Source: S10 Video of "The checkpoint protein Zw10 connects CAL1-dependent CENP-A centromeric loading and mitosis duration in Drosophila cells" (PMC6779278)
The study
The authors use Drosophila S2 cells to ask how loading of the centromeric histone CENP-A by its chaperone CAL1 relates to the course of mitosis and to the spindle assembly checkpoint, which delays anaphase until chromosomes are properly attached and aligned. They change the levels of individual proteins by overexpression or RNAi and film living cells.

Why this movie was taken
It is the RNAi example of a pair; a separate movie (S9 Video) shows cells given control dsRNA. Here cells were treated for 72 h with dsRNA against Zw10, a checkpoint protein and member of the RZZ complex. They stably express H2B-GFP (chromatin, shown green) and mCherry-Tubulin (microtubules; apparently the grey/white signal, as the caption does not state the display colours). Single panel, DeltaVision widefield microscope, 60X objective, 25°C, one frame every 3 min; the printed clock runs from 0 to 36 min (13 frames), cut from a 16 h recording. Scale bar 5 µm.

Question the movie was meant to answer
How do chromatin and microtubules behave, and how long does mitosis take, in a cell depleted of Zw10?

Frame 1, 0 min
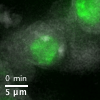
This Drosophila S2 cell is entering mitosis, when it must condense its chromosomes, build a bipolar spindle and attach each sister kinetochore to microtubules from opposite poles. Normally, unattached kinetochores hold back anaphase: the RZZ complex (Rod, Zw10, Zwilch) helps recruit Mad1-Mad2 there, and the resulting inhibitor keeps APC/C from destroying securin and cyclin B. RZZ also brings in dynein, which helps capture microtubules and later strips checkpoint proteins from attached kinetochores. Depleting Zw10 should therefore weaken the brake, so the cell may separate its chromatids sooner, perhaps before they are aligned. How completely Zw10 is gone from this cell cannot be seen.

The cell looks to be in prophase. Two mCherry-tubulin foci sit against the nucleus, about 4 µm apart and not yet on opposite sides; they are probably centrosomes that have begun nucleating asters. Interphase S2 centrosomes organise few microtubules, so such foci suggest mitotic entry. H2B-GFP still fills a rounded nucleus about 6 µm wide, but unevenly, consistent with early condensation, although interphase heterochromatin can also look patchy. No spindle has formed, and the round chromatin outline suggests the nuclear envelope still confines it. Tubulin gives no independent support: its haze is as strong over the nucleus as in the cytoplasm, either because widefield light from above and below covers the nucleus or because tubulin is already leaking in.

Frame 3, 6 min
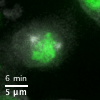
The cell is moving from prophase into prometaphase: its chromatin is condensing and the two centrosomes are becoming spindle poles. H2B-GFP turned lumpy by 3 min but kept a rounded outline; by 6 min it is a brighter, ragged mass with a blunt projection, probably a chromosome arm. Loss of the smooth contour suggests the nuclear envelope stopped confining the chromosomes between 3 and 6 min, though no envelope marker shows this.

The tubulin foci moved steadily apart, from about 4 to 5.5 µm, and sharpened, supporting their reading as centrosomes. In fly cells, kinesin-5 (Klp61F) and cortical dynein help drive this separation; which acts here is unseen. Most chromatin still lies to one side of the line between the poles, so chromosomes are neither aligned nor clearly enclosed by a spindle. The cell body also looks rounder, as expected at mitotic entry.

Any checkpoint weakness would show later, in anaphase timing.

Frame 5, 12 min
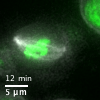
The cell has built a bipolar spindle around its chromosomes and is now in prometaphase, without a metaphase plate. The spindle was already bipolar at 9 min, when tubulin bundles joined the two poles and crossed the chromatin. Its poles moved from about 5.5 µm apart to 7-8 µm at 9 min and 11 µm at 12 min, so separation sped up once microtubules could reach the chromosomes. By 12 min the bundles are stronger, converge on each pole and run across and around the chromatin, probably as a mix of kinetochore fibres and interpolar microtubules. Sliding of antiparallel microtubules by kinesin-5 likely drives the elongation. The weaker half-spindle may have fewer microtubules or lie partly out of focus.

The H2B-GFP mass is more compact, its area falling from about 24 to 18 µm² as condensation and gathering proceed; much of its apparent brightening comes from tubulin bundles overlying it. It stretches along the spindle axis and sits nearer the stronger pole. The chromosomes are therefore not aligned, and no separated sister sets are visible. Losing kinetochore dynein along with Zw10 could slow alignment, but this arrangement is also normal so soon after envelope breakdown.

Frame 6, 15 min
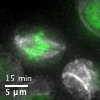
The spindle has stopped lengthening and the cell is now in mid-prometaphase, drawing its chromosomes toward the equator. The poles stay 10-11 µm apart, so outward sliding is probably now balanced by inward forces, including tension from attached kinetochores. The weaker half-spindle has filled in with tubulin bundles reaching the chromatin, consistent with kinetochore fibres maturing on both sides, although a focus shift could contribute. The tubulin at the other pole has become broader and less tightly focused.

The H2B-GFP mass has opened into an oblique, ragged band across the spindle, with one part still extending toward the broader pole and another projecting to the spindle's edge. This suggests congression is under way but incomplete. Chromatin remains one connected mass, so anaphase has not begun. Its dimming is shared by a neighbouring nucleus and does not indicate decondensation.

The cell with long microtubule bundles nearby probably drifted into view; its microtubules look interphase-like.

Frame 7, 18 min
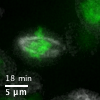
The cell is still in prometaphase, keeping its bipolar spindle while the chromosomes shift within it without forming a tight plate. The H2B-GFP mass is now roughly centred between the poles but still spans about half the spindle's length, with part reaching toward the broader pole. Congression is therefore incomplete.

One chromatin projection extends farther past the spindle's edge near the equator, with a tubulin bundle crossing its base. It is probably a chromosome arm lying outside the fibres, perhaps pushed out by chromokinesins or microtubules growing against it. A whole unattached chromosome is also possible, and no kinetochore marker can tell them apart.

The pole-to-pole distance is about 9.5-10 µm, so the spindle is holding its length or shortening slightly. Two curved tubulin bundles now flank the central chromatin more clearly. No sister sets have separated, so about 12-15 min after the inferred envelope breakdown anaphase has not begun, despite the Zw10 RNAi. This alone does not show that the checkpoint is active.

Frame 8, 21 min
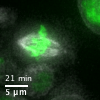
The cell is still in prometaphase, holding a bipolar spindle of steady length, about 10 µm, around chromosomes that have not formed a tight plate. The pole that had broadened is now more pointed, so its microtubule minus ends have probably been gathered again, work in which dynein and the kinesin-14 Ncd take part in fly cells. At the other end, tubulin forms two separate bundle groups that stop short of a faint spot about 1.5 µm beyond. The spot may be the centrosome, loosely connected to its fibres, but widefield focus makes this uncertain.

The H2B-GFP mass still spans about half the spindle, with fingers along the axis toward the pointed pole and narrow gaps between them, probably chromosome arms among microtubule bundles. The projection beyond the spindle's edge persists, so it has not been drawn in. No sister sets have separated; about 15-18 min after inferred envelope breakdown, anaphase has not visibly begun. The brighter chromatin is not further condensation, since a neighbouring nucleus brightened too.

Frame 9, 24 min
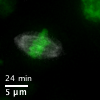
The cell has drawn most of its chromosomes into a narrower band across the middle of the spindle, so it is now in late prometaphase, approaching metaphase. The H2B-GFP fingers that reached toward the once-broader pole have retracted, and the mass has gone from about half the spindle's length to roughly a third. This fits more sister kinetochores becoming pulled from both poles, while chromokinesins probably push arms toward the equator. The whole image is dimmer, including neighbouring nuclei, which may hide thin arms and exaggerate the narrowing, but the change in shape looks real.

Alignment is not perfect: the band is oblique and ragged, and the projection beyond the spindle's edge remains, though it looks shorter. Congression can evidently proceed this far despite the Zw10 RNAi. The spindle keeps its length of about 10 µm, with blunter poles and fibres filling both halves. No sister sets have separated, 18-21 min after inferred envelope breakdown.

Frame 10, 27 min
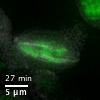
The cell has very probably entered anaphase, pulling its chromosomes toward both poles without having shown a tight metaphase plate. The oblique H2B-GFP band has become ragged strands extending along most of the spindle. The poles are now about 14 µm apart instead of 10-11, which favours anaphase over renewed chromosome scattering. APC/C has probably triggered securin and cyclin B destruction, letting separase cut cohesin while antiparallel microtubules slide the poles apart.

Segregation looks disorderly: chromatin near one pole is partly separated by a narrow gap, but much remains in the middle and trails toward the other pole beside long tubulin bundles. These may be lagging chromatids, perhaps attached to both poles, or stretched arms not yet cleared. The sideways projection is gone, presumably drawn into the spindle.

Anaphase thus began roughly 18-24 min after inferred envelope breakdown. The control-dsRNA cell took about 21-27 min by the same criterion, so these two cells do not differ clearly in timing at 3-min sampling. Nor does the ragged band by itself betray a weak checkpoint, since the control cell also showed no tight plate just before anaphase. The control differs in the next step: its first anaphase frame already shows two compact sister masses with a clear gap.

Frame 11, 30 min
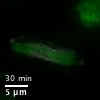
The cell is continuing anaphase, and its chromatids have reached the neighbourhood of both poles, but the two sets have not come apart cleanly. The poles are now about 16 µm apart, up from 14, and H2B-GFP extends almost to each centrosome. This supports the earlier anaphase reading and suggests that kinetochore fibres have shortened (anaphase A) while the spindle lengthened (anaphase B).

Tubulin has become sparse near the poles, leaving small centrosomal foci, and now lies mainly in bundles flanking the middle chromatin. These are probably interpolar microtubules beginning to form the central spindle, where kinesin-5 sliding can drive elongation.

Two bulky chromatin masses can now be told apart, but strands still join them across the equator, where H2B-GFP holds about half or more of the signal of the masses. Lagging chromatids, bridges or long trailing arms could explain this, and widefield blur may merge separate strands. The control-dsRNA cell, at most 3 min into anaphase, already had an empty equator, so this clearing is abnormally slow. Zw10 loss could cause it by letting anaphase start too early, or by impairing attachment directly: in fly neuroblasts RZZ is thought to hold back premature end-on attachments (PMC11809923). The dimmer H2B-GFP is not decondensation, since a neighbouring nucleus dimmed too.

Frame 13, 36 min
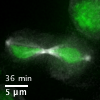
The cell has moved into telophase and is dividing in two. By 33 min the tubulin bundles bowed inward at the equator to about 2 µm. By 36 min they are gathered into a bright waist about 1 µm wide, probably squeezed by an actomyosin furrow. In fly cells, centralspindlin and the RhoGEF Pebble activate Rho1 at the midzone to build that ring, but none of these is labelled here. The fainter cytoplasmic tubulin now outlines two daughter lobes. The poles stayed about 16 µm apart until 33 min, then reached 17.5 µm.

At 33 min a thin H2B-GFP bridge still joined the two large masses through the narrowing midzone. By 36 min it is gone: H2B-GFP in the waist has fallen to background, and the masses end in tails tapering toward it. Much of the earlier middle chromatin was therefore probably trailing arms or late chromatids that cleared before the furrow closed, although a thread too fine for this microscope cannot be excluded. The masses remain drawn out, about twice as long as wide, whereas the control's at 36 min are nearly round. Equal chromosome numbers cannot be judged.

Despite Zw10 RNAi, the cell went from inferred envelope breakdown to deep furrowing in about 30-33 min, with chromatin clearing the midzone only 9-12 min after anaphase began.

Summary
Mitosis distributes chromosomes by attaching sister kinetochores to opposite spindle poles. The checkpoint, which uses RZZ to recruit Mad1-Mad2, normally delays anaphase until attachment is complete. In this S2 cell treated with Zw10 dsRNA, centrosomes were already forming asters at 0 min. Chromatin lost its smooth outline between 3 and 6 min, suggesting envelope breakdown. A bipolar spindle was present by 9 min and 11 µm long by 12 min, around unaligned chromosomes. From 15 to 24 min the spindle held about 10 µm while the chromosomes congressed to a narrower but ragged band, with one projection outside the spindle.

Between 24 and 27 min the poles jumped to 14 µm and chromatin stretched into strands, so anaphase very probably began then. At 30 min two chromatin masses were still joined by strands across the midzone, and at 33 min by a thin bridge while the interpolar bundles bowed inward. By 36 min the bundles formed a 1 µm waist free of detectable chromatin, with poles 17.5 µm apart. Abscission was not reached.

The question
The movie shows the behaviour well: a bipolar spindle forms (9 min), chromosomes congress incompletely (15-24 min), a disorderly anaphase begins (24-27 min), and the cell furrows deeply (36 min). From inferred envelope breakdown (3-6 min), anaphase took about 18-24 min. The control-dsRNA cell (S9) took about 21-27 min, so this pair shows at most a slight acceleration, within the sampling error. The control also passed through a three-armed spindle, which may have lengthened its mitosis. Tubulin is not excluded from the Zw10 cell's nucleus even at 0 min, so its breakdown time rests on chromatin shape alone.

The clear difference is in segregation. The control also lacked a tight plate just before anaphase, yet its first anaphase frame shows two compact masses and an empty equator. The Zw10 cell needed 9-12 min to clear its midzone. A weakened checkpoint could contribute, but faulty attachment is at least as good an explanation: fly neuroblasts without Mad2 show very little aneuploidy (PMC4058087), while RZZ is thought to restrain premature end-on attachments (PMC11809923). Many cells and proof of Zw10 depletion are needed.

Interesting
1. Chromatin stayed outside the spindle near the equator from 15 to 24 min and was no longer distinct at 27 min. Chromatin also sticks out beyond the spindle in the control and in CAL1-induced cells (S4) that then divide cleanly, so it is probably a long arm and not a Zw10 effect. An unattached chromosome is less likely. Labelling CENP-A or Ndc80 would locate its kinetochore.

2. At 18 and 21 min a tubulin spot lay about 1-1.5 µm beyond the bundles of one half-spindle. It may be a centrosome loosely tied to its fibres, since losing dynein detaches centrosomes in S2 cells. Confidence is low, because focus could mimic it and Zw10 acts mainly on kinetochore dynein. A centrosome marker, z-stacks and more control cells would test this.

3. Chromatin strands crossing the midzone at 30 min thinned to a bridge at 33 min and were gone by 36 min, leaving tails pointing at the waist. Late chromatids are plausible, as fly zw10 mutants show lagging chromatids, but long arms would look similar (moderate confidence). Faster imaging with a kinetochore marker, and counting centromeres in daughters, would distinguish them and reveal aneuploidy.

